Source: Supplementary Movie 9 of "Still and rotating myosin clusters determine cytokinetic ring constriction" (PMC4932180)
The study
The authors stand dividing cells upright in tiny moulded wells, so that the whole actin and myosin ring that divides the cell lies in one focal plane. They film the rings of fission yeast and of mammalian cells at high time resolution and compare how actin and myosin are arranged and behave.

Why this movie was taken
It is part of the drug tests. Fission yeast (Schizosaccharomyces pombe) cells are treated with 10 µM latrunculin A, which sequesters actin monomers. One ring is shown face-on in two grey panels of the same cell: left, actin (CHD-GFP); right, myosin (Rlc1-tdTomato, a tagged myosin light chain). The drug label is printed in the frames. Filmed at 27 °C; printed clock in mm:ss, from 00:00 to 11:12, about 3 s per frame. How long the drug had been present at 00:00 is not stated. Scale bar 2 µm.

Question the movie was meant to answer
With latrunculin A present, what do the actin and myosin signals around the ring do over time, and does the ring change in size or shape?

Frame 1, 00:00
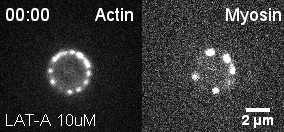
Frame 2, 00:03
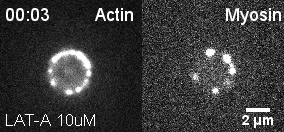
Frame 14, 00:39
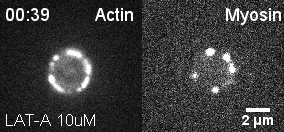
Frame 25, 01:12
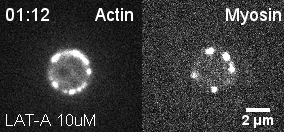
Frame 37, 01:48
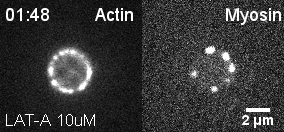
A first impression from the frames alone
Actin still cycles on a 15-20 s clock in 10 µM latrunculin A, with patch-like local birth and death. Frames: compact actin spots appear, brighten and vanish in about 15-20 s. Some are born next to a spot that is still present, which rules out one body sliding, and the actin pattern is largely new after about 15 s. Known: endocytic actin patches in this yeast last about 20 s, and other work finds that lowering available actin favours formin-built networks over Arp2/3 patches. Inference: if these are patches, they keep working while the ring does not constrict, the opposite of what that competition predicts. Alternatively, drug-starved ring filaments rebundle on a patch-like time scale. Either way, monomer sequestration looks partial or selective.

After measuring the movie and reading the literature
Drugged yeast ring's actin spots mostly blink in place
In one dividing yeast cell given an actin-blocking drug, the actin spots still seen around the stalled ring mostly blink on and off in place for about 15-20 seconds, as membrane-uptake (endocytic) patches do, rather than travelling round the ring, although no patch marker was filmed to prove what they are.

What cannot be shown comes first. This is one cell, with no patch marker, no Arp2/3 inhibitor and no untreated movie fit for the same measurement. Identity, cause and generality are therefore untested.

What is seen is solid. In 10 uM latrunculin A the ring keeps its radius of about 1.6 um and its myosin sits as nearly still clumps, while actin spots light and fade round the circle. The actin pattern is uncorrelated after 15 s in both halves of the movie, as blinks about 11 s wide at half height would give.

Do the spots travel? The paper says actin clusters still move, at about 2 um/min in the drug. Of 144 tracked events, 85 drift below 0.6 um/min, 19 reach 1.2 and 1 reaches 2. Compared with simulated mixtures, the spreading of the pattern allows about 10-15% of spots to move at the paper's speed, not a majority. Births beside a spot that is still lit were found in 54 of 118 neighbour pairs; static simulations give 48%, all-moving ones 20%. Against a purely static picture, 41% of events drift at 0.6 um/min or more where static simulation gives 17%.

The likeliest reading, at about 80%, is endocytic patches. Published patches last 18-20 s and gather at the division site. Late in life 90 of 135 events shift inward, by a median of only about 24 nm, which is weak support. Lifetime alone does not decide it: the paper's own untreated actin clusters live 16.4 s. In-place rebundling of ring filaments remains possible.

This is not surprising biology. A later paper states that low latrunculin A removes ring and cables but spares patches, and that more than 10 uM is needed to remove patches. The note's conflict with monomer competition is that known selectivity; 'partial or selective' is right, 'clock' is not.

What is left as new is a measurement and a lead. The measurement is that the drug movie shows mostly blinking, where the source paper describes motion. The lead is site memory: 65 of 147 sites are relit 24-36 s later, 44% against 57% at other angles, with the dip in 29 of 30 sectors and in every third. The return near 66 s is weaker and missing in the last third. The deciding experiment is end-on imaging of fimbrin with CHD, with and without latrunculin and CK-666.

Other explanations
1) The paper's view, actin clusters moving along the ring at about 2 um/min (Fig. 3j): about 7% as the main cause, though a 10-15% minority of movers is allowed. For: 19 of 144 events at 1.2 um/min or more; slanted streaks such as frames 125-155. Against: only 1 of 144 at 2 or more (the finer tracker in a check caps at 2.2; the a check search is wider), and the correlation width excludes a majority. The paper's kymograph method keeps only clusters traceable as lines over at least three images, which would select movers or successive neighbours (inference).
2) Ring filaments re-bundling in place on a patch-like time scale: about 12%. For: same radius as myosin; slight excess drift; no marker. Against: no registry with myosin, published dose response.
3) Drug partly inactive or absorbed in the moulded wells: compatible with the best explanation, untested. Against full inactivity: still myosin clumps, no constriction, recovery after washout in Fig. 5d.
4) Focus or noise artefact: under 2%.

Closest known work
Nearest: PMC7511234 (opened, passages): S. pombe, 0.15-0.2 uM LatA disassembles cables and ring but not patches; more than 10 uM needed to abolish patches. Same selectivity. What differs and is left as new: end-on view at 10 uM, lifetime and drift of spots, site memory.
PMC4833314 (opened, passages): fimbrin patches around the ring and at the furrow rim; no drug seen in the passages.
PMC6977972 (opened, passages): patch lifetime 18.4 +/- 3.5 s and about 20 s; no latrunculin in the passages returned.
PMC6908435 (opened, passages): fission yeast patch movement.
PMC6557641 (opened, passages): CK-666 depletes patches and increases formin-built actin, the opposite perturbation. Burke 2014, cited there, could not be opened.
PMC5106388 (opened, passages): 50 uM LatA, rapid complete depolymerisation.
PMC5068959 (opened): wild type completes cytokinesis at 0.2-0.5 uM.
Two searches for repeat use or refractoriness of endocytic sites gave no match by title or opening; that is a limited search.

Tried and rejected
First half-maximum lifetime tracker (48 s; merges spots). Movie 4 as control: thresholded, its correlation is 0.29 at 6 s and broadens by 3 s (13.5 to 16.0 degrees), which may be real motion or processing, so untreated actin may truly move. Link to myosin positions: not significant. Event-aligned troughs: partly forced by peak picking, so site memory rests on the autocorrelation and the other-angle control. Dead times of 0-18 s do not give the dip at 30-36 s. My earlier wording that neighbours 'often' coexist is narrowed: 54 of 118, and its force comes only from the simulated comparison. My earlier 'no common motion above 0.5 um/min' is narrowed to 'at most about 10-15% at 2 um/min'. The 66 s return is weakened by the last third.

